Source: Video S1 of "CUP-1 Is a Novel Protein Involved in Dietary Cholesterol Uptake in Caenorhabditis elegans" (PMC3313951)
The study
The authors study cup-1 (formerly tag-130, ZK721.1), a gene for a predicted transmembrane protein in the nematode Caenorhabditis elegans. They compare worms lacking it with wild type, grown with or without added cholesterol, in several tests including locomotion.

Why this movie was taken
It is part of the locomotion test, here for worms grown with cholesterol supplementation and filmed on plates without food. After a title card, there are two labelled panels: left, N2 (wild type); right, CUP-1 (gk245), a deletion removing the cup-1 promoter and first exon. There is no fluorescent marker; the worms appear dark on a pale background. In the method, about 20 worms were placed in a 12 cm² area of an agar plate bordered by filter paper soaked in copper chloride, and filmed through a stereomicroscope at 3 frames per second for 8 to 10 min; software then tracked them to measure speed. Playback is sped up 5 times. No clock or scale bar is visible in the frames supplied.

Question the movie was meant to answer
Does the crawling of cup-1(gk245) worms differ from that of wild type when both are grown with cholesterol, and if so, how?

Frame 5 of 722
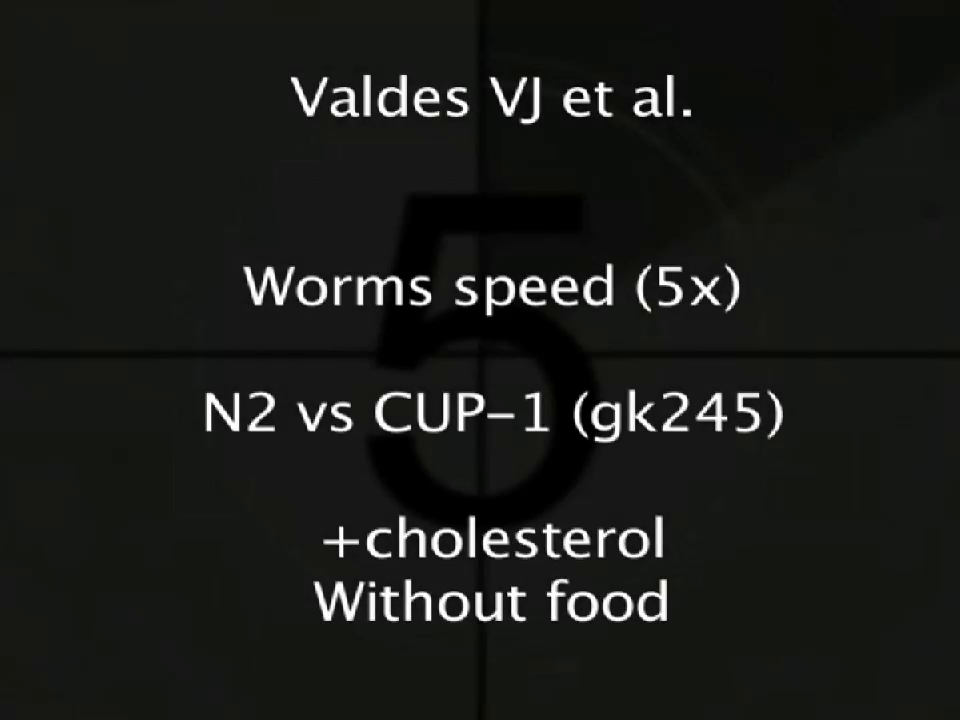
The system is the crawling *C. elegans* worm, in which a small motor circuit drives body-wall muscle. From other work, cholinergic motor neurons contract muscle on one side of the body while GABAergic neurons relax the opposite side, so dorsoventral bends travel along the body and push the worm across agar. Forward and backward command interneurons set direction. Without bacteria, wild-type worms escape the dopamine-dependent slowing that food causes; they first search locally with frequent reversals and sharp turns, then make longer runs. The copper border should repel them through head chemosensory neurons such as ASH, keeping them in the arena.

Worms cannot make sterols, so they need dietary cholesterol, in small amounts, for steroid hormones and probably membrane functions. CUP-1 is a predicted transmembrane protein related to the SID-1 family. Losing it could alter sterol handling and, through that, nerve, muscle or general vigour, though an unrelated role is possible. The experiment asks whether gk245 worms crawl differently from N2 even when cholesterol is supplied.

No worm is visible yet: the title card gives only the genotypes, "+cholesterol", "Without food" and 5× playback, so neither strain's behaviour can be judged, and apparent speeds will be exaggerated equally if both panels share that playback rate.

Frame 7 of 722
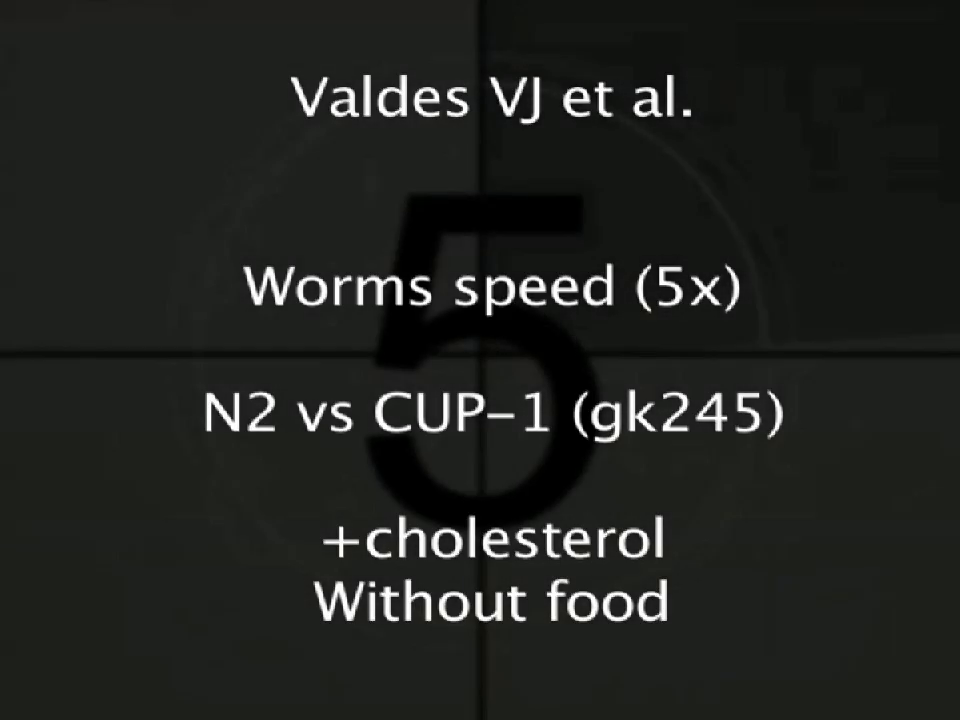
Neither strain can be assessed yet: the title card is still running and no N2 or *cup-1(gk245)* worm is in view, so this interval says nothing about crawling, reversals or posture. The only change belongs to the countdown animation behind the text, not to any animal.

The stated conditions do set what the coming comparison can test. Because both strains are fed cholesterol, a crawling difference would mean that supplementation at this dose does not fully make up for the loss of *cup-1*. That could happen if the mutants take up or distribute sterol poorly, or if CUP-1 acts in nerve or muscle independently of sterol. Equal crawling would fit either a defect rescued by cholesterol or no locomotor role at all, and only the worms grown without added cholesterol, not part of this movie, could separate those.

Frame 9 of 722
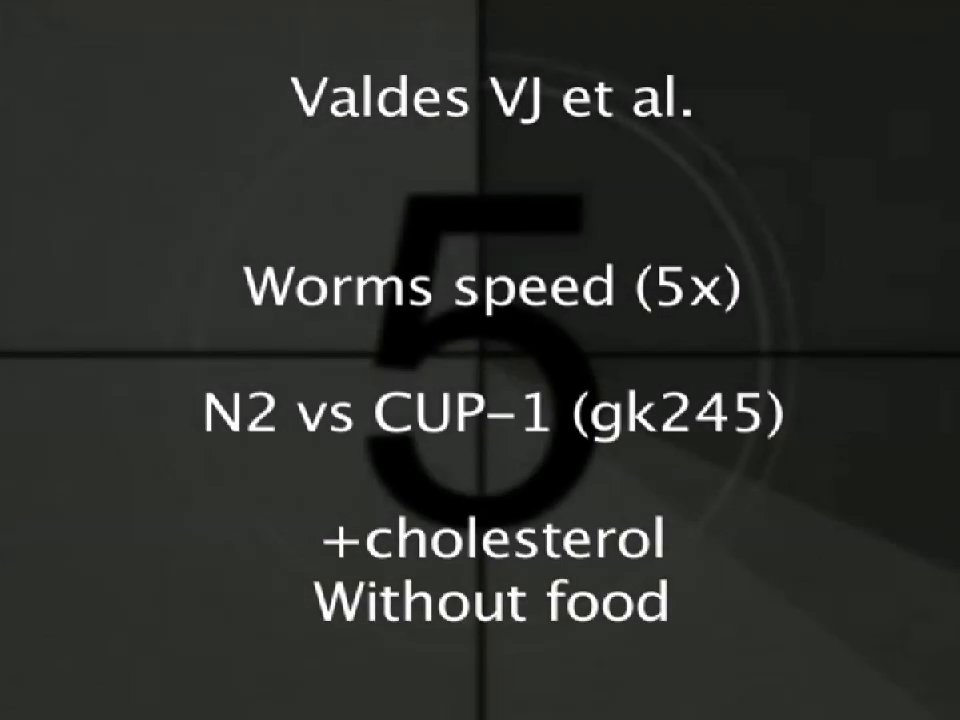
Neither N2 nor *cup-1(gk245)* worms have come into view, so the movie still shows no behaviour. The title card persists and only its countdown animation has moved on.

When worms do appear, a difference in speed alone will not locate the defect. A worm's net progress depends on how often it bends, how deep the bends are, how well they grip the agar, and how much time it loses to pauses and reversals. Slow but well-formed waves would point to the drive from motor neurons or to muscle output, or to general vigour. Normal waves broken up by frequent reversals would point instead to the command circuit or sensory input. Body size matters too, since a smaller worm usually covers less ground per wave.

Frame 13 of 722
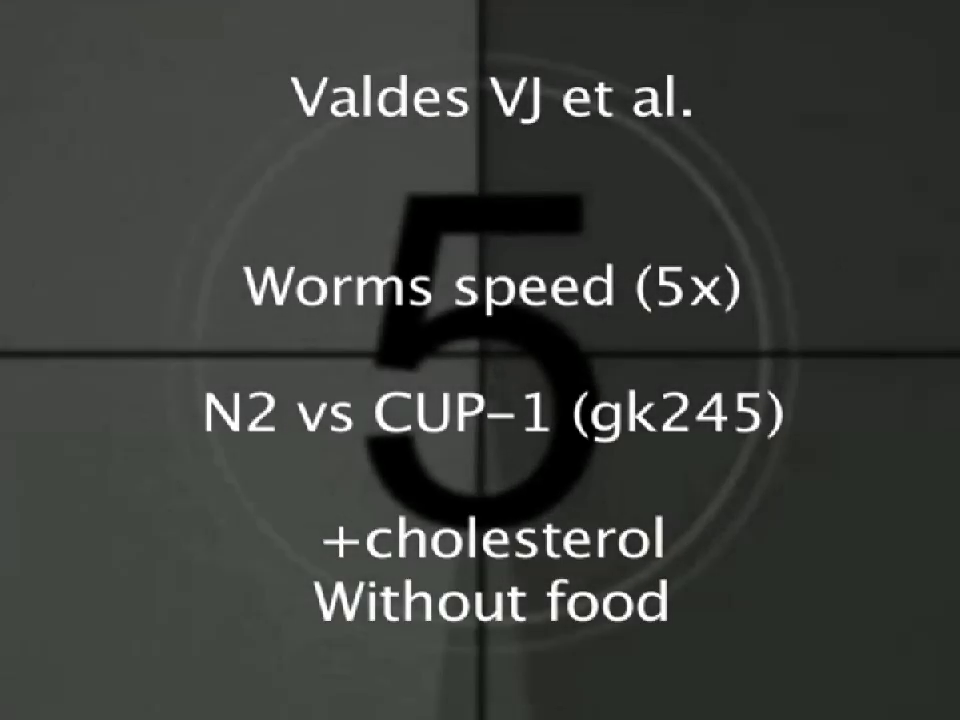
No N2 or *cup-1(gk245)* worm has appeared yet, so this interval adds nothing about how either strain crawls; the title card remains and only its countdown sweep has advanced.

The "without food" condition will shape how the coming panels can be read. In other work, wild-type worms taken off bacteria shift over several minutes from local search, with many reversals and sharp turns, to longer forward runs, as sensory and interneuron signalling reports the lasting absence of food. A strain difference could therefore reflect a difference in the timing of that shift rather than weaker propulsion, particularly if the two groups were filmed at different times after transfer. Sampling single worms for a few seconds would not separate these; the more useful comparison is the whole group of about 20 per arena, over minutes.

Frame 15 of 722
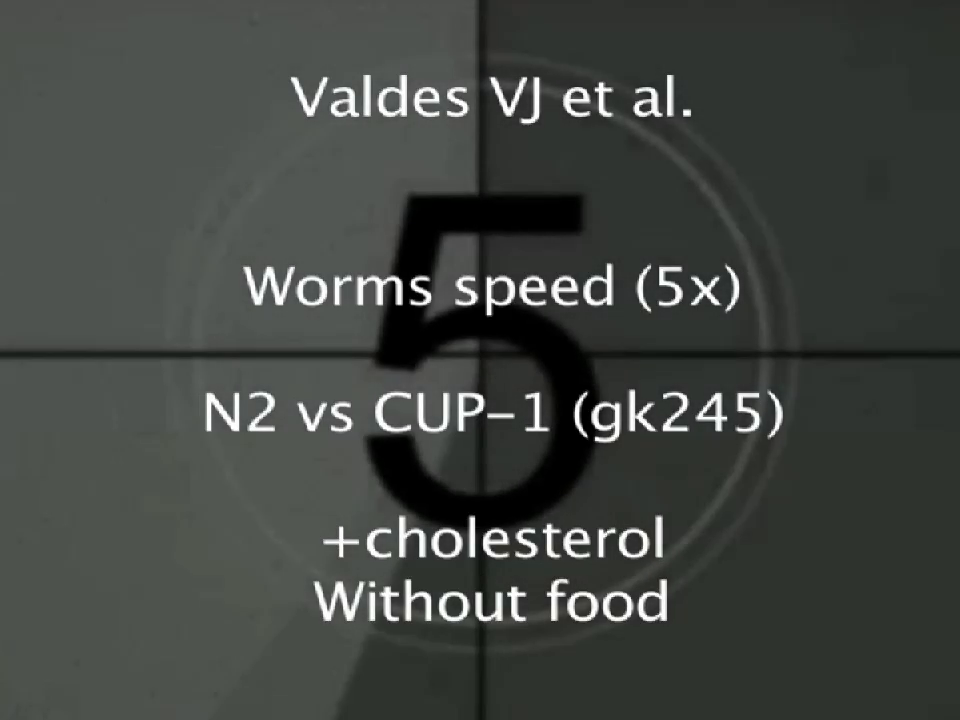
Neither N2 nor *cup-1(gk245)* worms are in view yet, so their crawling remains unseen; the title card persists and only its countdown sweep has moved.

The allele itself limits what a difference could mean. Because gk245 removes the promoter and first exon, it probably abolishes or strongly reduces *cup-1* expression in every tissue from embryo to adult. A slow mutant could therefore be moving poorly because its adult neurons or muscles lack CUP-1 now, or because it developed with altered sterol supply and grew into a smaller or weaker animal. Crawling alone cannot separate these, and a single deletion strain also leaves room for background mutations, which rescue with a wild-type copy of the gene would rule out.

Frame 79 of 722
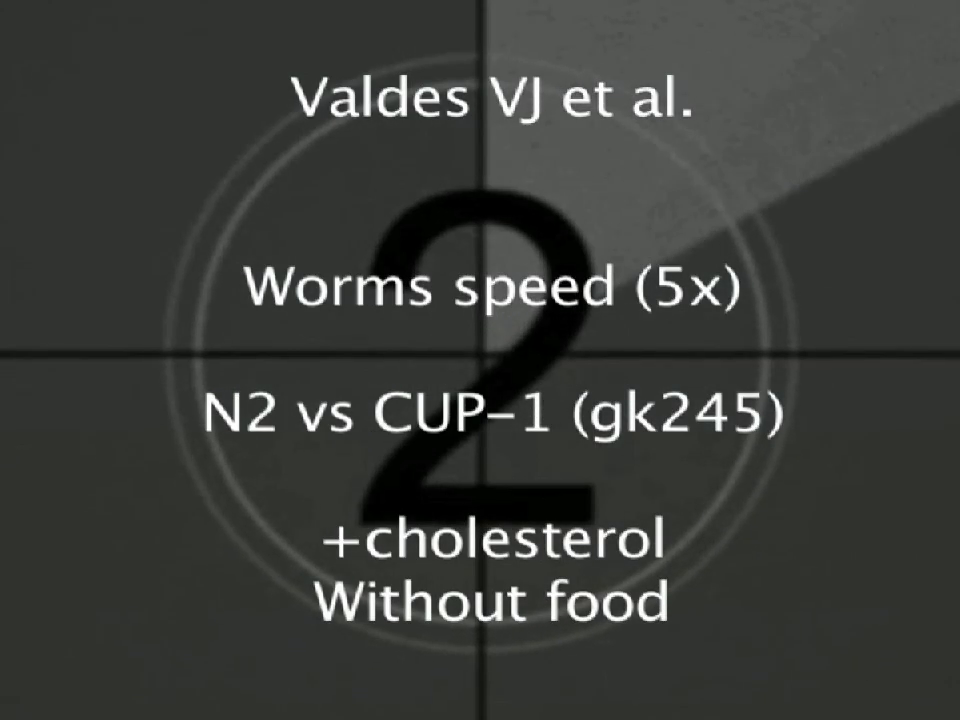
Neither N2 nor *cup-1(gk245)* worms have appeared by this point, so the movie still gives no evidence about crawling in either strain; the title card remains while its countdown runs from 5 to 2.

The filming rate decides which parts of the behaviour can be read once worms appear. In other work, wild-type worms on bare agar make roughly one full body wave every two to three seconds and advance a few tenths of a millimetre per second. Filming at 3 frames per second should therefore catch several postures per wave, enough to follow forward progress, pauses and longer reversals. Brief head swings, which are driven partly separately from the body wave, would be poorly resolved. A mutant defect limited to fine head steering could thus be missed, whereas weaker propulsion or frequent stopping should show.

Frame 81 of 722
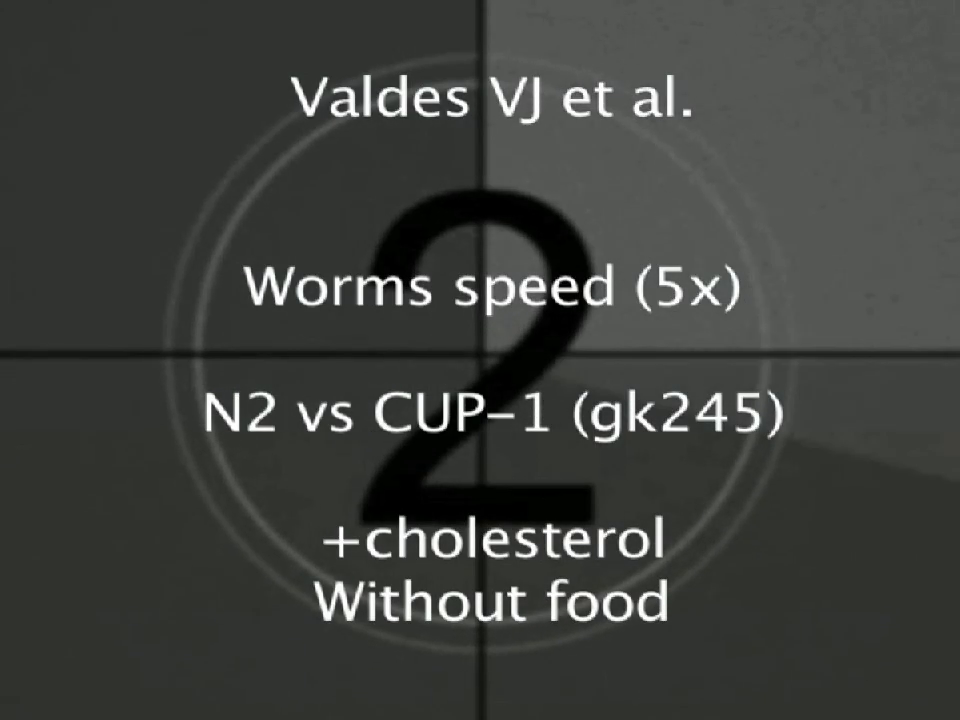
Neither N2 nor *cup-1(gk245)* worms are in view yet, so this interval shows nothing about how either strain crawls. The title card is unchanged apart from its countdown sweep, and the faint specks in its background are film texture, not animals.

One feature of the arena will matter when worms appear. In other work, copper sensed by ASH and other head neurons makes a worm back up and turn away. A strain that crawls faster should therefore reach the border more often and lose more forward progress to these reversals, which would tend to shrink a real speed difference. Runs in the open middle of the arena should be the cleaner measure of propulsion, while behaviour at the edge would also reflect copper sensing.

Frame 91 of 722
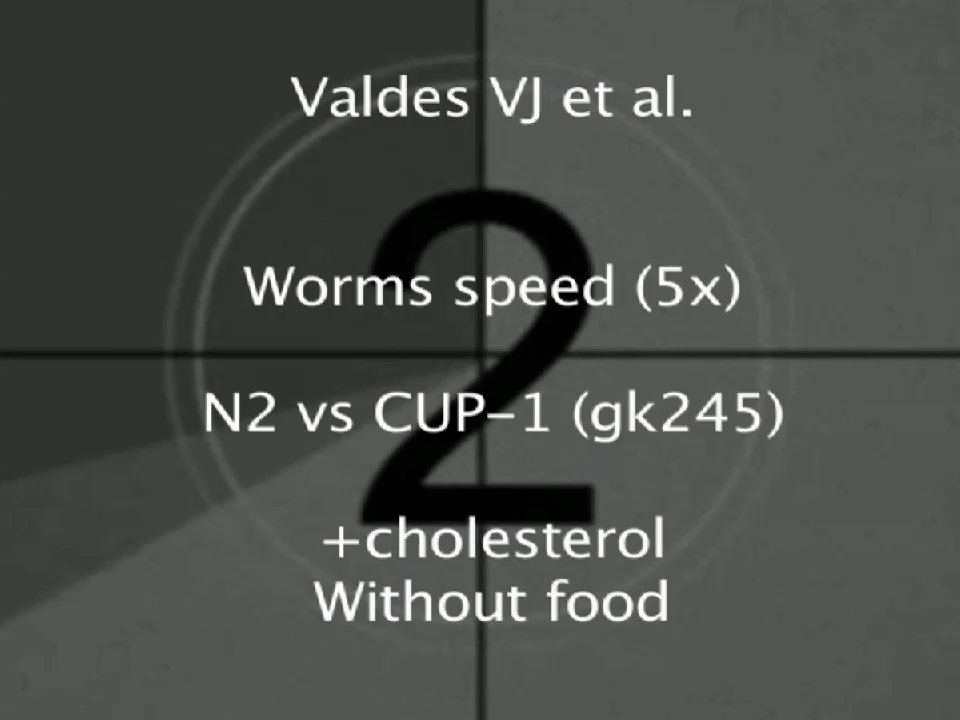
Neither N2 nor *cup-1(gk245)* worms have come into view, so this interval again shows nothing about crawling in either strain; only the title card's countdown sweep has moved.

The two stated conditions, cholesterol and no food, act on the worms over very different times. In other work, mothers load sterol into their oocytes with yolk lipoproteins, and the effects of sterol deprivation become severe mainly in the next generation. A recording of 8 to 10 minutes off food should therefore hardly change a worm's sterol stores, whereas it is long enough for its search behaviour to change. A difference in crawling present from the first moments would probably reflect how the mutants grew or how their nerves and muscles work. One that emerges only during the recording would point more to their response to losing food.

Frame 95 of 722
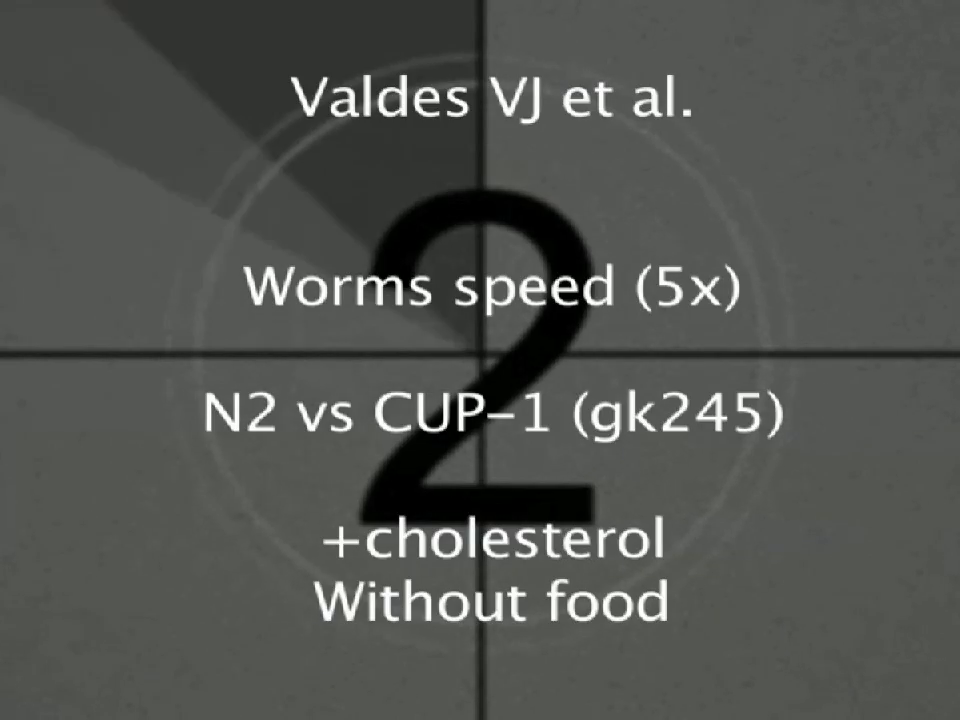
Neither N2 nor *cup-1(gk245)* worms have appeared, so this interval gives no evidence about crawling; only the countdown sweep behind the title has moved.

One route by which sterol could reach behaviour is worth keeping in mind. In other work, the touch receptor neurons need MEC-2, a membrane protein that binds cholesterol and supports the mechanosensory channel, and worms lacking touch receptor function tend to be sluggish as well as touch-insensitive. If CUP-1 helps deliver sterol to such membranes, its loss could reduce spontaneous movement even with sound muscles. That is a guess, and crawling alone could not confirm it: a gentle-touch test would be needed to tell it from weak motor drive or muscle.

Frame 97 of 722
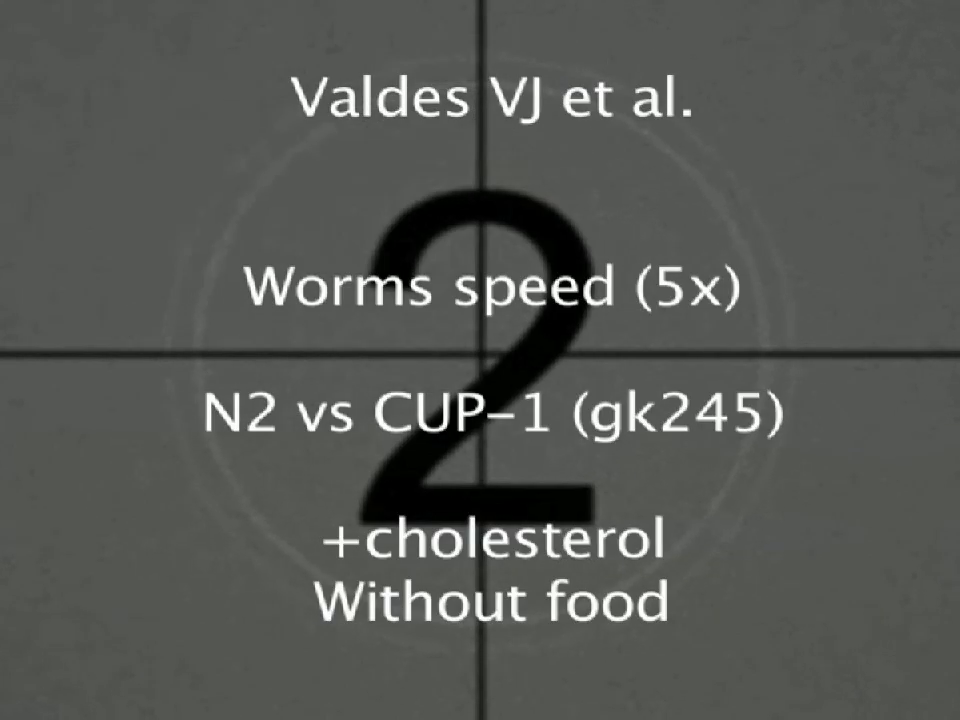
Neither N2 nor *cup-1(gk245)* worms have come into view, so crawling in both strains is still unseen; the countdown sweep has only finished its turn behind the same title text.

One qualification to the note at frame 91: a difference present from the first moments need not come from growth, nerve or muscle capacity alone. In other work, being picked or washed onto a new plate stimulates a worm's mechanosensory neurons and raises its activity for some minutes. If these worms were filmed soon after transfer, early speed would partly report this arousal. A mutant that senses touch poorly could then look slow at first and come closer to N2 as the wild type calms down, whereas weak motor drive or muscle should keep it slow throughout. This is a guess to check against the panels, and it depends on how long the worms were left to settle, which is not stated here.

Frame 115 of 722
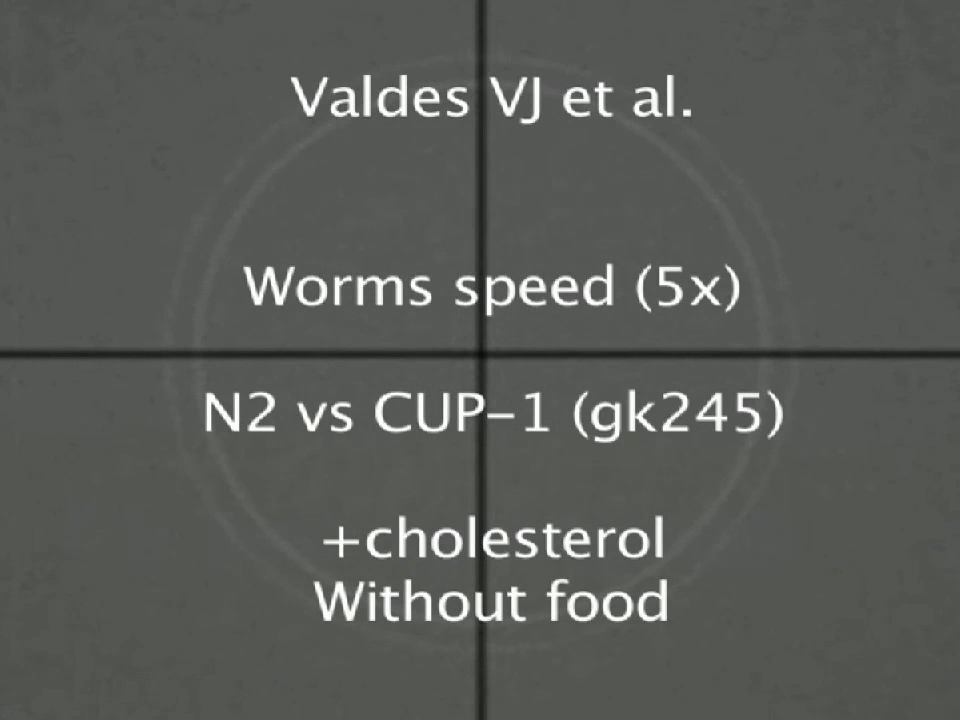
Neither N2 nor *cup-1(gk245)* worms have appeared, so this interval still gives no evidence about crawling in either strain. The countdown has ended and its numeral is gone, leaving only the title text.

Developmental stage is one more thing to check when the panels open. In other work, shortage of sterol or of the steroid hormones made from it slows growth and can disturb molting. If loss of *cup-1* has a similar effect despite the supplement, which is only a guess, worms matched by hours since hatching would not be matched by stage. Younger, smaller mutants would then cover less ground even with healthy motor neurons and muscle. Similar body lengths in the two panels would weaken that explanation, whereas visibly shorter mutants would make it necessary to express speed in body lengths before inferring a motor defect.

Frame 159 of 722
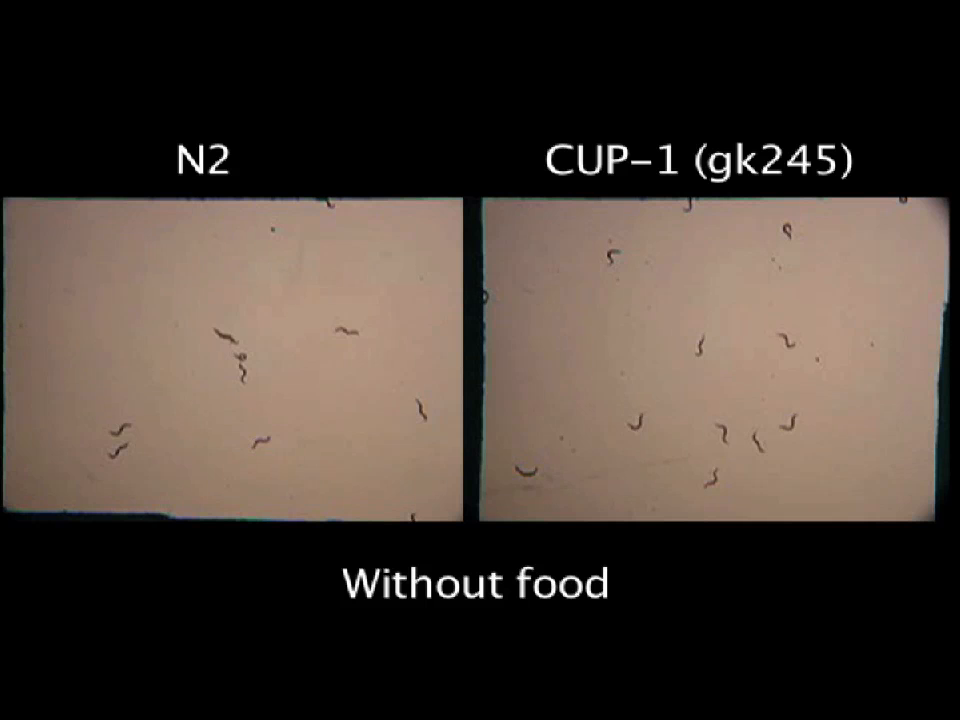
Worms of both strains are now in view, and their body-wall muscles hold the alternating dorsal and ventral bends used for crawling, so the mutants can clearly form a body wave. This is a single posture per animal, so it says nothing yet about speed. Most N2 worms carry compact S-shaped waves. Several *cup-1(gk245)* worms are also S-shaped, but others are J- or C-shaped and one near the border is almost closed into a loop. That loop could be a sharp omega-type turn or a resting coil, and the shallower curves could be one phase of a wave, a turn or weaker bending; only motion will tell.

Body lengths look broadly similar, which weakens the idea in the frame 115 note of much younger, smaller mutants, provided the panels share a magnification. Both groups are spread over open agar rather than clumped, apart from one N2 cluster that seems to be touching worms, so most can be followed singly.

